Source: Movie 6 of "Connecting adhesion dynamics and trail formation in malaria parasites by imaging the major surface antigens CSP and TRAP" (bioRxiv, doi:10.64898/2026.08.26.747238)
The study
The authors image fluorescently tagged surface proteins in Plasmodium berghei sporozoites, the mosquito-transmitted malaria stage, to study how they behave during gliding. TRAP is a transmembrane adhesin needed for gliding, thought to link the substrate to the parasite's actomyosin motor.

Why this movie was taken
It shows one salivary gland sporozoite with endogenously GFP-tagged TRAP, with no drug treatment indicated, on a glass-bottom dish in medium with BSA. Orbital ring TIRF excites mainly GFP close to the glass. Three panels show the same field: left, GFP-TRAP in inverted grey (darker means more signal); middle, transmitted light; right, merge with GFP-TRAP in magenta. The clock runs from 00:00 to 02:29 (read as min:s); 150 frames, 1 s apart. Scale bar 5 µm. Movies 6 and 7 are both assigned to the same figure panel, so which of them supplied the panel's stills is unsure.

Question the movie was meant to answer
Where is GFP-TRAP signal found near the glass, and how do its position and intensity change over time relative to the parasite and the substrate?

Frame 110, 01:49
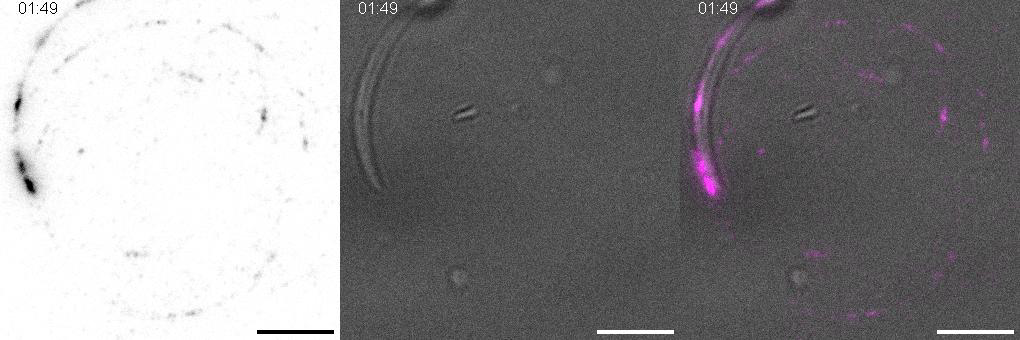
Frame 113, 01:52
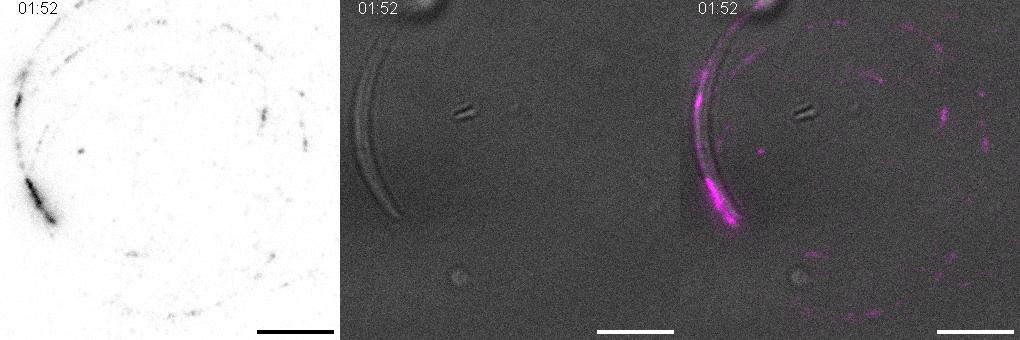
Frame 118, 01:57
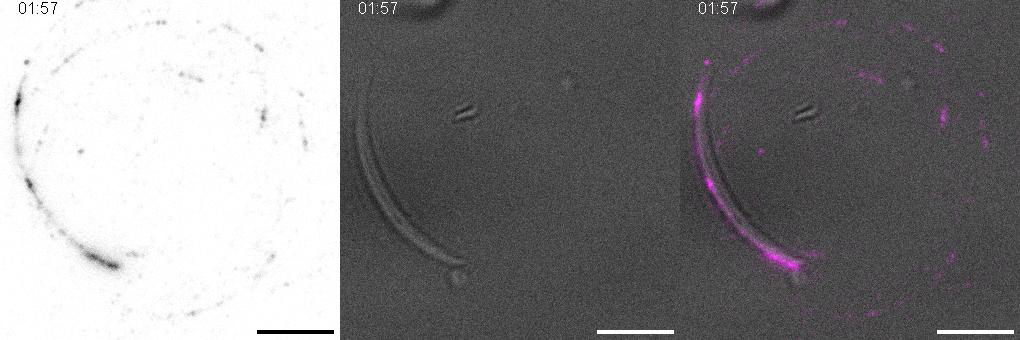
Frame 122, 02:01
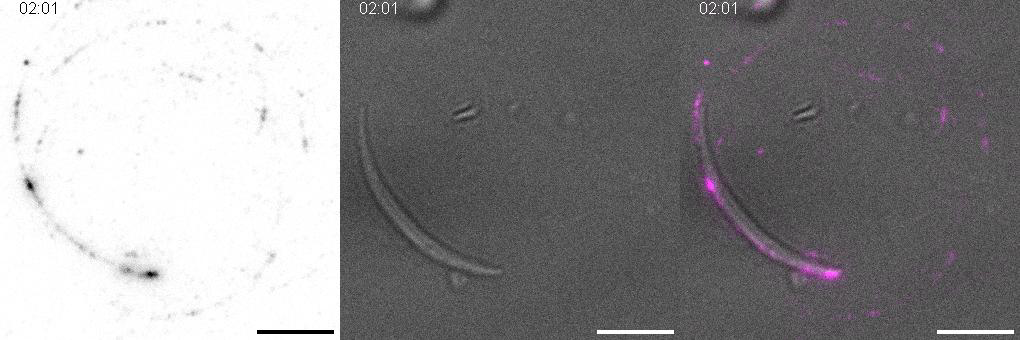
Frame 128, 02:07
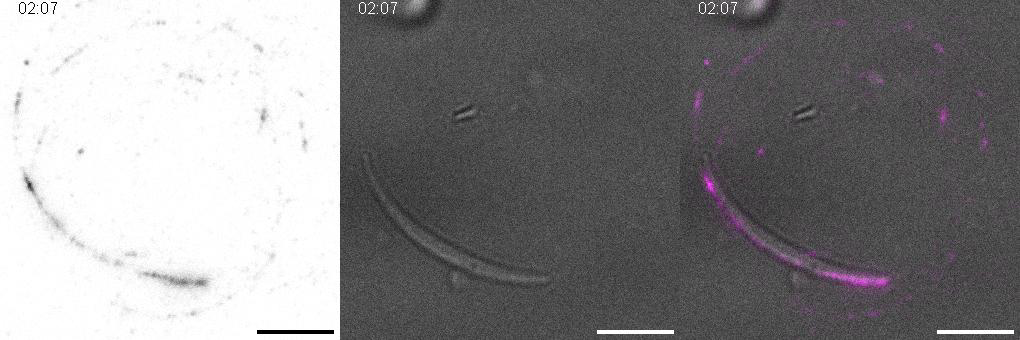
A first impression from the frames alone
TRAP stops on the glass as discrete focal contacts born at the front, which the body slides over from front to rear. Seen: the core concentrated at the tip at 01:49 holds its place, is drawn into a streak by 01:52, separates by 01:53-01:54 and stays fixed until the tail reaches it around 02:07-02:09. The rest of the frontal patch moves on with the tip. This recurs about eight times in three laps. Known: the standard model has TRAP binding substrate and passing rearward on actomyosin. Inference: engagement is episodic and local, like a small adhesion site with birth, maturation and release, rather than an even rearward flow. Fixed position does not prove that these sites bear force.

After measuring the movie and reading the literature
Malaria parasite glides over fixed patches of adhesin
In the two gliding parasites measured, small patches of the adhesion protein TRAP appeared under the front end and stayed put on the glass while the body slid over them, with nearly all leaving some behind; the source paper already reports and plots this.

A gliding Plasmodium sporozoite is thought to secrete the adhesin TRAP at its front, grip the substrate and move forward as the grip passes to the rear. The first reader saw GFP-TRAP patches arise at the front, stop on the glass and let the body slide over them.

Three tests of the wider claim are missing: force was not measured, the motor was not perturbed, and the inert-marker control fails because both CSP-GFP movies opened are saturated over the body. What follows concerns position and intensity only.

The observation is confirmed. At the flagged site the peak settles near (30,185) at frames 109-110 and stays there to frame 140 while the front leaves. Across Movies 6 and 7, 20 of 20 strong sites in two sporozoites drift by 0.027 µm/s or less, and all were nearly dark beforehand; 19 of 20 leave residue. The front moves at 0.75 µm/s on lap 3. As these sites were picked for persistence, I also ran a test without picking: signal under the body correlates between frames in the lab frame (0.73-0.80) and hardly in the cell frame (-0.20 to 0.18), in favour of the lab frame in 42 of 44 overlapping pairs. The flagged site is covered for about 20 s and drops as the tail arrives near frames 128-131.

Some measurements narrow the reader's wording. The number of sites depends on the threshold, 8 or 14 on the path of the first 75 frames, so contacts look graded. One site left almost nothing. The plateau is disturbed by a signal that travels with the cell, which the paper's Fig. S6 attributes to ER; it is not maturation. Local, fixed TRAP contact is therefore supported; strictly episodic engagement with birth, maturation and release is only partly so. TRAP stuck passively to the glass fits the pixels as well as motor-coupled adhesion.

The paper reports the core. Its abstract states distinct TRAP adhesion sites with retrograde translocation, and its results describe apical signals fixed to the substrate, citing this movie. Fig. 4C marks a static site, Fig. 5F-H repeats the analysis under TLCK, and Fig. 6A plots this parasite on this lap, its third site matching mine at 7.6 µm within about a second. Earlier interference microscopy described sites passing front to rear. The finding is real, and already the paper's own.

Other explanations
1. Stage drift, repeated frames or display artefact: excluded; about 0.01. 2. Membrane height alone: evidence against is the residue after departure at 19 of 20 sites and the lab-frame correlation; evidence for is that front lift does dim the signal (frames 18-21) and that the needed inert-marker control is saturated. A fixed bump in the glass pressing the cell closer is not excluded for plateau brightness. As sole cause about 0.04; as a contributor likely. 3. Older deposits lit again: pre-passage 1-11 levels at all 20 sites; about 0.01. 4. Secreted TRAP or membrane stuck passively to glass without motor coupling: fits every pixel measurement equally well; about 0.3 for at least some sites. 5. Intracellular stores: explain the front patch and the second moving signal, which travel with the cell, not the fixed lines.

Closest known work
Nearest: the source preprint (opened): same movie, phenomenon and reading; left as new: nothing of substance. PMC12583564 (opened at passages): sporozoite RICM shows adhesion sites forming at the anterior, moving to the posterior and disassembling, citing Munter 2009; differs in not imaging TRAP. PMC3406075 (opened at passages): uncleavable-TRAP mutants stick at the rear; passages read contain no live single-site TRAP imaging. PMC12884444 (not opened, abstract opening only): sporozoite traction force and a surface adhesin. Munter 2009 was not opened.

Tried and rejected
CSP-GFP as inert control: Movies 1-3 and 4-5 both saturated (the frame 161 mask of a check took in the whole transmitted background and is discarded). Transmitted-light drift: noisy, replaced by a fluorescent deposit. First threshold script failed, rerun in a check. First slope fits on three sites gave up to 0.011 µm/s; the refit on all 20 gave up to 0.027 µm/s. Site 'maturation' rejected: the re-brightening moves with the cell. The lap 3 hit at 2.1 µm (pre-passage 146) is a window-edge false positive. Movie 9 circle fit was crude, so it is not counted.

